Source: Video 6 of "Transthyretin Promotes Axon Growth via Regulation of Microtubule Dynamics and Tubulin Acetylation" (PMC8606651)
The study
The authors ask whether TTR, a plasma and cerebrospinal fluid protein, affects microtubule dynamics and axon growth in mouse peripheral neurons. They use cultured dorsal root ganglion neurons and sciatic nerves from wild-type and TTR knockout mice.

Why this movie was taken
It belongs to the ex vivo imaging of sciatic nerves from Thy1-EB3-YFP mice. EB3-YFP labels growing microtubule plus ends, seen as moving spots (comets); here the signal appears dark on a light background. Videos 5 and 6 are cited together for TTR knockout nerves; from the order, this one is most likely the crushed nerve, 3 days after injury, in an axon region distal to the crush. The file has no descriptive caption, so uninjured versus crushed is not certain. Single panel, spinning disk confocal. Methods state 2 min recordings of 60 frames (about 2 s apart), but this file has 75 frames, so its timing is unsure. No clock or scale bar is evident.

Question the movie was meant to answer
How many EB3 comets are there in a TTR knockout axon after nerve crush, and how do they move?

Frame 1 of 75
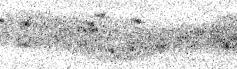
The system is a stretch of sensory or motor axon inside a mouse sciatic nerve that lacks transthyretin, probably distal to a crush made three days earlier, though the file does not confirm the injury. In axons generally, microtubules lie in parallel with most plus ends facing away from the cell body. EB3 binds the GTP-tubulin-rich cap of a growing plus end and drops off when growth stops, so each EB3-YFP comet marks a microtubule being extended, while stable or shrinking ones stay unseen. An injured axon needs this polymerization to rebuild its cytoskeleton and support regrowth, and the movie asks how much of it persists without TTR, through the number, speed and direction of comets.

At this moment the axon holds a diffuse pool of EB3-YFP, presumably mostly unbound protein, that fills the shaft and outlines its uneven calibre, including a wider middle stretch. Against it stand roughly ten denser spots, some short and aligned with the axon, scattered along its length and often near its margins. These are candidate growing plus ends, suggesting that polymerization continues at many sites. The signal is noisy, however, and a still image cannot separate comets from static EB3 aggregates; only directed movement will show which spots are growing microtubules and which way they point.

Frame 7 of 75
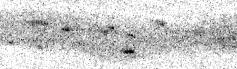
The axon is actively extending microtubules, and all in one orientation: every spot that can be followed over several frames advances the same way along the shaft, while the axon outline stays put, which argues against tissue drift and static EB3 aggregates. If the usual plus-end-out arrangement holds, that direction is distal, though the movie does not mark the cell body.

Growth rates differ. Near one end, a comet that has just entered the field gains on the one ahead until their signals nearly merge into a streak, probably as two plus ends growing along neighbouring tracks. Along the lower margin of the wide stretch, a weak spot present from the start barely advances for about four frames, then brightens strongly as its steps lengthen. Growth that speeds up and leaves a longer GTP cap fits this.

Turnover is also visible. A new comet appears in the upper half of the shaft, marking rescue, fresh nucleation or a plus end entering the focal plane. Others fade, including one at the lower margin beyond the wide stretch, as expected when growth stops and EB3 unbinds, though leaving focus would look similar. So polymerization does persist without TTR, but whether it is reduced needs the wild-type comparison.

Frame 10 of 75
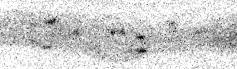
The axon keeps lengthening the same set of microtubules, with all traceable plus ends still growing in one direction. Most comets advance by similar amounts, so the differences in growth rate noted earlier look modest here. The strong comet along the lower margin and its neighbour above converge slightly as they leave the wide stretch, probably because the microtubules follow the narrowing shaft. Behind them, two other plus ends move on as a pair, nearly in step.

The long streak near one end has condensed into a single compact comet. Either the trailing plus end caught up with the leading one, or one of them lost its EB3; the movie cannot separate these.

EB3 signal also varies during growth. One comet dims sharply yet seems to keep advancing, and a faint one at the lower margin sharpens again farther along, so fading need not mean catastrophe: a shorter GTP cap or a shift in focus fits too. The upper-margin comet beyond the wide stretch has just weakened, and its fate is open.

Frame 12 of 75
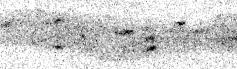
The axon keeps extending its microtubules in the one direction, and the comet whose fate was open at the upper margin beyond the wide stretch has its answer: its plus end never stopped growing. It brightens strongly while advancing at about the same pace as its neighbours, so its earlier dimming was not catastrophe. EB3 binding may have recovered as the GTP cap lengthened, or the microtubule may have come back into focus. The lower-margin comet behind the wide stretch also sharpens as it moves, while the upper comet of the converging pair weakens but keeps pace.

The two plus ends growing in step now overlap as one streak, probably on closely spaced microtubules; their separate ends are hard to resolve. Another comet enters along the upper side, adding a growing microtubule to this stretch.

A faint patch beyond the brightened comet hardly moves, so not all the EB3-YFP signal marks growth; this one may be a static accumulation or a paused end.

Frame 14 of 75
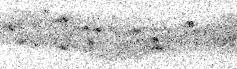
The axon keeps growing microtubules in one direction while some growing ends switch on and others weaken. In the upper half of the wide stretch, two EB3 comets sharpen close together behind the overlapping streak, where only faint signal stood a moment earlier. No distinct comet led up to them from behind, so they are probably rescued or newly nucleated plus ends, though ends rising into focus would look the same. They have barely moved yet, so they remain candidates until they advance.

The streak ahead first condenses into one strong comet, then dims sharply while still creeping forward. EB3 is leaving, which may mean slowing growth and a shrinking GTP cap, or a loss of focus.

Growth rates differ more than I suggested: the upper-margin comet covers up to twice the distance of the converging pair. The patch beyond it dims in these last two frames without moving. So short a dip cannot decide between a static EB3 pool and a stopping end.

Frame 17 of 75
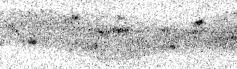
The axon's two candidate ends in the wide stretch are confirmed as growing microtubules: both EB3 comets advance steadily, in the shared direction. The leader extends faster and draws ahead of the follower, its signal stretching into a long streak. That may reflect a longer GTP cap left by faster growth, or a second plus end on a neighbouring track.

Growth rate also seems to vary over time. The upper-margin comet, which outran the converging pair before, now covers less ground than the pair's lower member, although it stays bright. The pair's upper member is lost as a separate spot, through EB3 release, loss of focus or merging with its neighbour.

Elsewhere growth probably ends: the lower-margin comet behind the wide stretch fades without returning, and the weakened streak ahead can no longer be traced. A faint spot at the upper margin above the leader is a possible new end. Without TTR, then, growing ends still turn over, with long runs beside short ones.

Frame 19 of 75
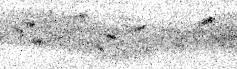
The axon sends its growing microtubules along diverging tracks through the wide stretch. The leader advances faster, and its streak thins and tilts toward the upper margin, while the follower stays compact, moves steadily and angles inward. They therefore probably ride separate microtubules within a splayed array, all still growing in the shared direction. The upper-margin comet beyond also advances and lengthens along the rising margin.

Turnover continues. Near the entry end, a fresh comet sharpens in the upper half and then moves forward, through rescue, nucleation or arrival in focus. The possible new end above the leader steps forward, so it is probably growing, but its signal sinks into the background in the last frame; stopped growth, EB3 release and defocus all remain possible. The lower-margin comet beyond the wide stretch also dims almost to background as it advances.

At the lower side of the wide stretch, a spot fades and sharpens again farther along. It is a separate plus end from the lower-margin comet I said had faded, because the two stood side by side a few frames ago, and it angles toward the lower margin at a slower pace than most.

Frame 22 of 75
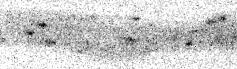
The axon keeps up its one-way microtubule growth, and a comet separation suggests what one elongated EB3 streak was. The streak at the upper margin beyond the wide stretch resolves into two comets moving forward one behind the other. Its earlier lengthening therefore probably came from two neighbouring plus ends, not one longer GTP cap.

Three plus ends near the entry end advance at similar rates on separate tracks. The middle one fades and sharpens again while advancing, whereas the lowest strengthens and then dims without stopping. The follower in the wide stretch covers more ground, then slows and turns diffuse in the last step, possibly an early loss of cap.

Two ends that had nearly vanished come back. At the upper margin above the follower, and at the lower margin beyond the wide stretch, a comet sharpens about where steady growth would have carried the dimmed end, with faint signal along the way. Each is therefore probably the same microtubule, which kept growing through a weakly labelled or out-of-focus spell. The leader weakens and is lost, and the lower spot in the wide stretch drops from view too, by EB3 release or defocus.

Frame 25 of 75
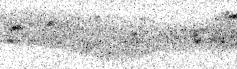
The axon recruits two more growing microtubules into this stretch, and they extend at clearly different rates. Two EB3 comets come in at the entry end: the one in mid-shaft covers about twice the distance of the one along the lower margin and stretches out as it goes. The shared direction holds.

Ahead of them, growth or its signal thins out. Of the earlier trio, only the uppermost plus end is still distinct, having dimmed and sharpened again while advancing; the other two are lost, by EB3 release or defocus. The follower sharpens once more, but its steps shorten to almost nothing as its signal falls by about two thirds. Shortening steps suggest a plus end that is stalling while its GTP cap shrinks, since defocus alone would not slow it. The upper-margin end above it moves on, then dims.

The lower-margin comet beyond the wide stretch keeps growing steadily. At the exit end, the upper-margin pair reduces to one strong comet reaching the edge; whether the trailing end stopped or merged is unclear.

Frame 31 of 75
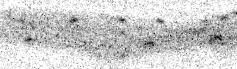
The axon keeps growing its microtubules one way, and one plus end gives the clearest view yet of growth halting. The fast mid-shaft comet advances for about three frames, halts abruptly while still strongly labelled, and over the next three frames loses most of its EB3 in place. This order fits a stalled plus end whose GTP cap then decays better than one simply leaving focus. Whether the microtubule then shrinks cannot be seen.

Ahead, the stalled follower apparently resumes. Its signal stays near background for about three frames, then a comet sharpens within a small step of where it faded and grows on into the lower shaft beyond the wide stretch. A rebuilt cap on the same microtubule fits, though a second end starting there would look alike.

Elsewhere growth persists. The uppermost comet moves steadily on. Ahead of it, two upper-margin ends advance through dim phases and sharpen again, the farther one more slowly; the farther is probably the one that had just dimmed. Along the lower margin of the wide stretch, the slow end seen there earlier probably sharpens again, then creeps forward while weakening.

Near the exit, a slanting EB3 streak condenses into one advancing comet, so at least one of its probably several ends keeps growing.

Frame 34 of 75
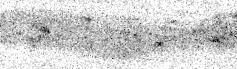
The axon's halted mid-shaft plus end near the entry apparently starts growing again: right after its signal decayed, a strong EB3 comet sharpens only a short step ahead of the stall, at the same height, and advances. So that halt was probably a pause in which the GTP cap shrank and was rebuilt, not the end of the microtubule's growth, though a second end starting there would look alike. All growth is still one-way.

Other plus ends slow or stall. The lower-shaft comet beyond the wide stretch shortens its steps to about half while its streak contracts into a compact spot. EB3 comets generally shorten as growth slows, because less GTP-tubulin is left behind the tip, so this fits deceleration. The lower-margin comet near the entry end takes one short step, then barely moves as its signal turns diffuse, probably another stall with cap loss. Near the exit, the strong lower signal no longer advances, so the end I called growing has apparently paused, or static EB3 or overlapping ends hold signal there.

The uppermost comet continues unevenly. Of the two upper-margin ends ahead, the nearer fades after one more step, whereas the farther now keeps a steady pace despite dimming. The exit's upper-margin end grows quickly to the field edge.

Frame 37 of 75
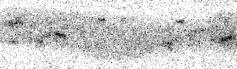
The axon brings two more growing microtubules into this stretch, while several ends I thought were failing grow on. One EB3 comet enters in the upper half and advances fast, its streak turning patchy in the last step; a fainter one follows the lower margin more slowly. All growth remains one-way.

The mid-shaft comet near the entry end first barely advances, then lengthens its steps and sharpens into a dense streak. That fits faster growth leaving a longer GTP cap, although focus could add to the brightness.

The exit's lower signal moves forward again, favouring a temporary pause over static EB3, unless another end has taken its place. I called the diffuse lower-margin comet near the entry a probable stall too early: it still creeps forward. The lower-shaft comet also advances, though its EB3 weakens and spreads.

The uppermost comet keeps even steps at about twice the pace of the farther upper-margin end, which sharpens again.

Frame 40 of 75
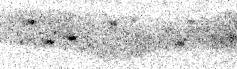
The axon's microtubules show how reversible slow growth can be: the lower-margin plus end near the entry, once taken for a stall, resumes fast growth. Its diffuse EB3 signal hardly moves at first, then condenses into a strong comet that takes lengthening steps. This fits a pause in which the GTP cap shrank and was rebuilt, although a second end starting at the same place would look alike. The lower-shaft comet beyond the wide stretch also sharpens and advances, so its earlier weakening was not the end of growth. The mid-shaft comet speeds up too, with a dim spot creeping behind it that may be another, slower end.

The farther upper-margin end does the opposite, shortening its steps and then dimming, probably slowing before cap loss. The exit's lower comet reaches the field edge, leaving only diffuse signal.

The fast upper-half comet moves in even steps while its patchy streak becomes compact, so here comet length does not track speed. Growth remains one-way.

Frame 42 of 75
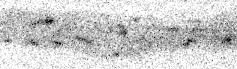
The axon adds growing microtubules along its lower margin. Behind the lower-margin comet near the entry, a dim spot strengthens and advances evenly, confirming a growing end. Another spot has just appeared at the entry itself. In the wide stretch, a faint lower-margin signal sharpens slightly ahead, a likely third end. Rescue, nucleation or arrival in focus could explain these last two.

The older lower-margin comet nearly vanishes, then sharpens farther on, but its steps are shorter, so its fast growth did not last. The upper-half comet keeps a quick pace while regaining a long EB3 tail, either a longer GTP cap or a trailing second end. The mid-shaft comet thins and tilts toward the lower margin, probably following a microtubule along the widening shaft. The uppermost comet turns diffuse, then sharpens again as it angles inward from the upper margin.

At the upper margin of the wide stretch, a weak spot just beyond where the nearer upper-margin end was lost brightens but hardly moves. It is probably that end, paused and regaining its cap, or a new one starting there. The farther upper-margin end takes a short step as it brightens, then largely fades, so it too may be pausing. Traceable growth remains one-way.

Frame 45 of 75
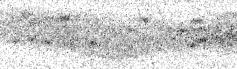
The axon keeps growing microtubules one way, but several plus ends in and near the wide stretch slow down. The former uppermost comet, now in mid-shaft, drops to about half its earlier pace and loses nearly half its EB3 signal, yet still edges forward in the last step. A GTP cap shrinking with slower growth fits this better than defocus alone, which would not shorten the steps. The mid-shaft comet nearer the lower margin contracts and shortens its steps, almost stopping, yet sharpens again, so it is probably paused. The second lower-margin end also decelerates, while the older one ahead fades out.

Others grow on. The upper-half comet advances quickly even as it dims, and the upper-margin end that had hardly moved now lengthens its steps, so it is growing again after its pause. The farther upper-margin end only hovers, still dimly labelled. Near the exit, one elongated lower signal resolves into two ends that both move on, while another reaches the field edge.

The likely third lower-margin end in the wide stretch vanished at once, so it remains unconfirmed.

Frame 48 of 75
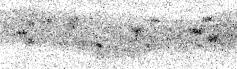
The axon keeps extending microtubules one way, and two plus ends that had slowed resume growth. The mid-shaft end I called probably paused turns diffuse without advancing, then condenses and moves forward along the lower margin of the wide stretch. The former uppermost comet, dim a moment ago, sharpens in the upper wide stretch and moves on, creeping at first. A GTP cap that shrank and was rebuilt fits both, though a second end starting at the same place would look alike.

Near the exit, three ends advance on separate tracks. The upper-margin one, which had been hovering, now keeps nearly even steps. The middle one moves slightly faster and at a fairly constant rate, even as its EB3 signal peaks and then spreads. The lowest advances unevenly, while the end behind it fades.

The next upper-margin end, over the wide stretch, outpaces the former uppermost comet behind it. Near the entry, a new spot holds still before its first step. The second lower-margin end, which I saw decelerate, takes two good steps and then vanishes, and the upper-half comet sinks into a diffuse patch.

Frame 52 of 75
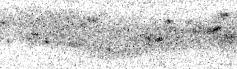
The axon keeps extending its microtubules one way, and the upper-half plus end that had sunk into a diffuse patch is probably still growing: the patch sharpens into a comet, advances, then spreads again. The upper-margin end ahead also survives a dim spell, keeping a fairly steady pace.

Near the exit, the middle end takes its longest steps in the last two frames, gaining on the steadier upper-margin end. It acquires a long tail and tilts upward; faster growth leaving a longer GTP cap fits, but a spot trailing it earlier suggests a second end on a nearby track. The lowest end moves on while its signal disperses.

In the wide stretch, the lower-margin end that had resumed growth slows and weakens again. Farther along, a strong spot appears well ahead of the mid-height comet, which dims and barely advances in its last step. That gap exceeds its usual step, so the strong spot is probably another end, rescued, nucleated or newly in focus.

At the entry, one lower-margin end goes from creeping to clear advance, and two more candidates have just appeared.

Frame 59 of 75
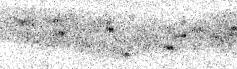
The axon keeps growing its microtubules one way, and two neighbouring plus ends beyond the wide stretch split onto separate tracks. The leader holds mid-height while the follower, which had barely advanced, moves off toward the lower margin, turns diffuse, then sharpens again, both at similar pace.

Dim spells again prove survivable. The mid-shaft comet near the entry spreads out of sight, and one reappears where steady growth would have carried it, probably the same end. A lower-margin comet in the wide stretch creeps and blurs, then sharpens with longer steps, fitting faster growth, though refocusing may contribute to the sharpening.

Both entry candidates advance, confirming growth, but the lower is then lost. The fast upper-half comet runs along the upper margin before fading. A strong spot behind it, and another in the upper half near the entry, suggest rescue, nucleation or arrival in focus.

Near the exit, the middle end's acceleration does not last: after a short step it fades, while the upper-margin end reaches the field edge.

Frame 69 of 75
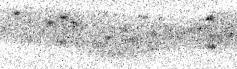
The axon keeps growing its microtubules one way, and two plus ends beyond the wide stretch extend at clearly different rates. The lower-margin end grows at about one and a half times the pace of the upper-margin end and draws level with it by the end, just passing it. Both stay well labelled, each dimming and brightening along the way. The mid-height end between them turns diffuse and can no longer be followed confidently, through EB3 release or defocus.

Comets on separate tracks dim together midway and several sharpen soon after, pointing to a brief focus change rather than synchronized cap loss. The mid-shaft end from the entry region survives this, reappearing about where steady growth would carry it.

In the wide stretch, the strong upper comet takes a few steps and is lost; another above it follows the upper margin onward, weakly labelled. The lower-margin end there advances, slows and fades almost to background, but a comet that sharpens farther along the same edge is probably the same end, still growing slowly.

Near the entry, a new upper-margin comet comes in and advances evenly, as does a lower-margin one. Three more cluster ahead in the upper half, probably mixing older and newly visible ends.

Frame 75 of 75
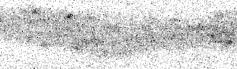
The axon is still extending microtubules one way as the recording ends. The three clustered ends in the upper half prove to be separate growing microtubules: the rearmost advances fairly steadily through a dim spell and sharpens again, the uppermost moves on before fading, and the third angles inward and is lost. Behind them, the upper-margin entry comet keeps nearly even steps.

In the wide stretch, two EB3 comets appear in turn, by rescue, nucleation or arrival in focus. The first shortens its steps and turns diffuse, probably slowing as its cap shrinks; the second, ahead of it, covers about twice the distance per frame before it too is lost. Along the lower margin, one end fades while another follows the edge behind it, and a new one advances near the entry. The exit's upper comet soon vanishes, while the lower one probably continues.

Without TTR, then, this axon sustains many growing ends, all oriented alike, with variable speeds and run lengths. Whether TTR loss reduces their number or speed needs the wild-type comparison.

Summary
In this TTR knockout axon, EB3-YFP binds the GTP caps of growing microtubules, so each moving comet reports a plus end adding tubulin. Comets were present from frame 1, and by frame 7 every traceable one advanced the same way, as expected for a uniformly oriented array, probably with plus ends distal. Growth persisted to frame 75. If frames are about 2 s apart, that is roughly 2.5 min, but the timing is unsure.

Individual ends were dynamic but often long-lived. Several could be followed with fair confidence for 30 frames or more across much of the field, through dim spells and pauses (frames 14–50, 14–55, 18–69). One end halted and lost most of its EB3 at frames 28–31, then apparently grew on from the same place at frame 32. Others slowed or paused and resumed at frames 24–28, 32–39 and 43–47. New ends kept entering or appearing, and some were lost, so the population was renewed. Fading alone does not show catastrophe, and appearance does not separate rescue from nucleation or refocusing.

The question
The movie answers this partly. It shows about nine strong EB3 spots at a time (range 6–14), with no steady decline, although the very last frame has only six. Automated linking found 38 runs of at least six frames, all in one direction and none reversed; pauses split some ends into several runs, and overlap and noise prevent an exact count. Typical growth is about a tenth of the axon's width per frame. The middle half of the runs lie within about 15% of that rate, and the extremes are about 0.6 and 1.7 times it. One short burst was faster, more than twice the typical rate (frames 14–19), but may combine two ends. Without a scale bar and sure timing, absolute speed is unknown.

Three companion axons from the same paper also grow almost entirely one way, at 0.8 to 1.1 times this rate if scale and timing match, but their files do not state genotype or injury. In cultured adult sensory neurons, 98% of comets likewise move away from the cell body (PMC12876149). The crush is unconfirmed, and any effect of TTR loss needs matched wild-type axons.

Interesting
First, plus ends that stall usually seem to resume from nearly the same place (frames 24–28, 28–32, 32–39, 43–47), and an upper-margin end probably did so after a longer pause (33–42). A stalled end may keep or rebuild enough cap to avoid catastrophe. Confidence is moderate, because a second end starting there could mimic resumption. Faster, thicker-volume imaging with labelled tubulin would test it.

Second, EB3 brightness tends to follow growth speed. Across seven long runs, the peak signal rose with the preceding step (rank correlation about 0.6), and nearly stationary ends were about half as bright as the fastest. Apparent comet length followed speed only weakly, perhaps because comets are short against the blur. In cultured cells, comet length does correlate with recent growth (PMC8606533). Confidence is moderate, since dim comets are harder to locate and focus adds scatter. Kymographs with super-resolution imaging and a second EB marker would test it.

Third, comets repeatedly follow the axon margins, the upper one throughout and the lower one near the entry (frames 17, 45, 75). Successive ends may grow along existing peripheral bundles. Recurrence is fairly sure, but shared tracks are a guess, since projection could contribute. Electron tomography, or comet tracks overlaid on a microtubule label, would test it.

